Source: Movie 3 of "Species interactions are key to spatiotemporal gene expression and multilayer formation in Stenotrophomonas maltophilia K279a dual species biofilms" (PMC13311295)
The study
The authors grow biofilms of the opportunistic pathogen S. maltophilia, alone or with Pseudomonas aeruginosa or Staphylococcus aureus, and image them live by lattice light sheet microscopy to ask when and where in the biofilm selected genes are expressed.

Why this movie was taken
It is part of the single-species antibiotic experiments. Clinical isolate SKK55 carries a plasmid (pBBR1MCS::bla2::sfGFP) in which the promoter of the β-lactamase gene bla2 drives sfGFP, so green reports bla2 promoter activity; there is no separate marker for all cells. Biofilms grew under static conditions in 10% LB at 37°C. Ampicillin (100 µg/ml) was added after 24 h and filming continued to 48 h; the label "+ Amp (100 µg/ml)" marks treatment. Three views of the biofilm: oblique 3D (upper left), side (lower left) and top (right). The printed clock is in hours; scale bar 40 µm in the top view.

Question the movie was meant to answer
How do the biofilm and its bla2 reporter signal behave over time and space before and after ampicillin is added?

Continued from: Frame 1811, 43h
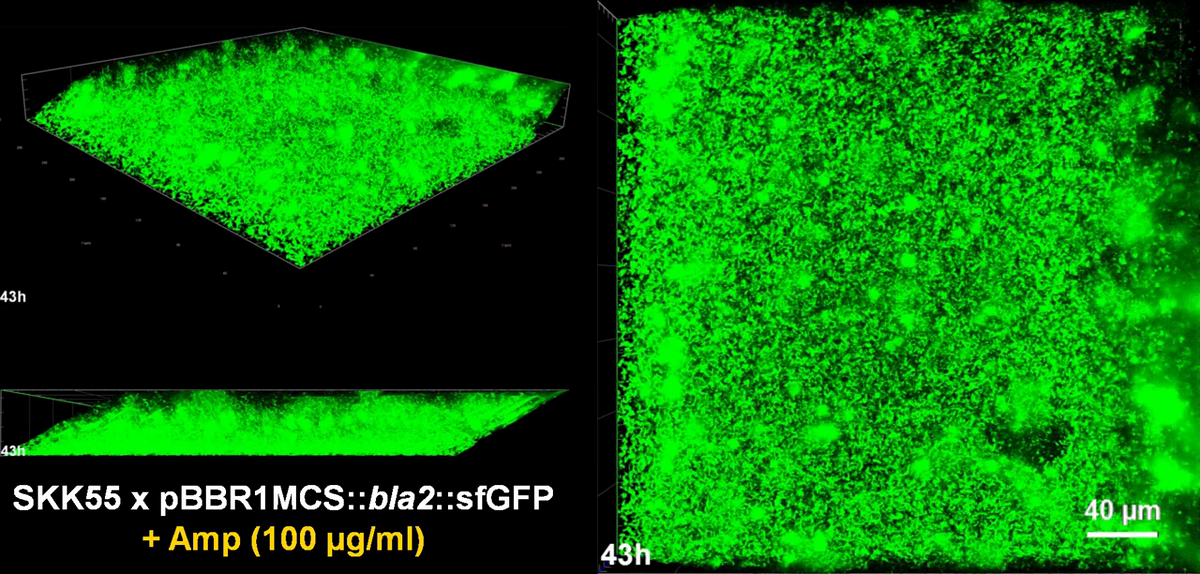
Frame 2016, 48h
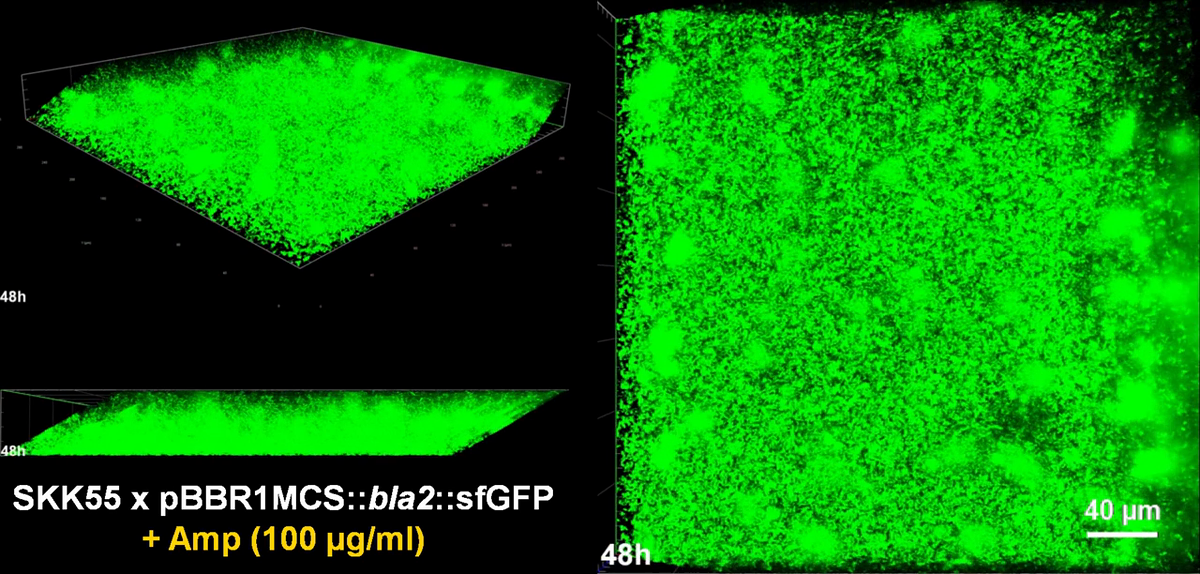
The biofilm reverses its late thinning and ends the recording as a denser reporter-positive layer, 24 h into ampicillin. The lawn stays open until about 44 h, then the spaces between rods close gradually, with dark space falling from about 15% to 2% at 48 h. In the side view, the intense base thickens and absorbs much of the bumpy canopy. This restores rather than exceeds the cover and depth of the earlier peak, and signal reaches the top of the imaged volume, so total thickness cannot be read. Continued division, settling of cells shed from aggregates and accumulating sfGFP could all contribute; brighter haze at the lawn edge means signal spread may exaggerate the last step.

This recovery weakens my suggestion of sustained bla2 shutdown or nutrient limitation, although stable sfGFP cannot show whether the promoter is still induced. The gap persists to 46 h, then partly fills as its neighbouring aggregate becomes less distinct. Large margin aggregates largely hold their positions, so they are probably attached, while several small central ones fade.

Rods remain short, without broad clearing or filamentation. The population therefore withstands this dose, probably through β-lactamase. In other work the ampicillin MIC of strain K279a was 254 µg/ml (PMC4667094), so if SKK55 is similar this dose would not be expected to stop growth. The movie does not measure ampicillin breakdown or viability.

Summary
*S. maltophilia* SKK55 builds a surface biofilm whose bla2 reporter rises strongly after ampicillin, while its cells persist as short rods. From 0 to 3.5 h, sparse rods and long threads become a continuous basal lawn. Much of this lawn disappears from view by 4–5 h, then short rods form a new carpet by 10.5 h. Reporter output stays low. It halves at 12 h, mostly by dimming in place, climbs slowly to 23.5 h, and steps up at 24.5 h when imaging resumes after drug addition; both steps are probably largely imaging effects.

After ampicillin at 24 h, the lawn stays dim until 26 h. Bright clusters appear at 26.5 h, bright rods spread across the field from around them by 27 h, and the lawn fills until a peak at about 33.5 h. In other work, β-lactams disturb wall recycling and AmpR activates the β-lactamase genes (PMC5574705), which probably explains the rise. Aggregates then build a canopy while the lawn beneath opens (to about 43 h); many loosen, large ones persist along the margins, and the lawn closes again by 48 h without exceeding its earlier peak. The β-lactamases probably allow this growth under drug.

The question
The movie answers this partly. It clearly shows low reporter signal in a basal layer before ampicillin (0, 10.5, 23.5 h), and a large rise beginning about 2.5 h after it (26.5–33.5 h). Bright clusters appear first, mostly above a dim base; the signal then spans the field and, from about 32 h, the whole imaged depth, so later thickness cannot be read. The paper's companion movie supports induction: with ampicillin from 0 h, the signal exceeds that of the untreated biofilm by 2 h, is intense by 4–5 h and stays high to 24 h. However, its untreated half is this same recording, so there is no independent control, and none runs to 48 h. Without an all-cell marker, promoter output cannot be separated from cell number, and saturation plus stable sfGFP hide later changes or shutdown.

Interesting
1. Long threads are common at 0 h and 4 h but rare by 10.5 h, before any drug. They could be filaments or cell chains; K279a forms long chains in exponential phase under ampicillin (PMC4667094). Their presence is certain, their nature and role are not. Membrane and DNA stains with single-cell tracking would distinguish septate chains from filaments, and an all-cell label with fixed focus would show whether the lawn really detaches at 4 h.

2. Induced clusters appear above a dim base at 26.5 h, and half an hour later bright rods are densest around them. Upper cells may meet ampicillin first, or already induced aggregates may settle from the medium and shed cells. My confidence is high for the pattern and low for the cause. A constitutive second fluorophore, fluorescent β-lactam and faster imaging would test it; an ampR mutant would test the induction route.

3. Two gaps form at or close to where the two diffuse bodies seen after drug addition fade. The clearer one, about 30 µm wide, narrows, reopens and partly fills by 48 h. They could be cell-free voids, local dispersal sites, shaded areas or reporter-silent cells. I am confident that they exist, but not what they contain. An all-cell label, matrix stain and viability stain would show this.

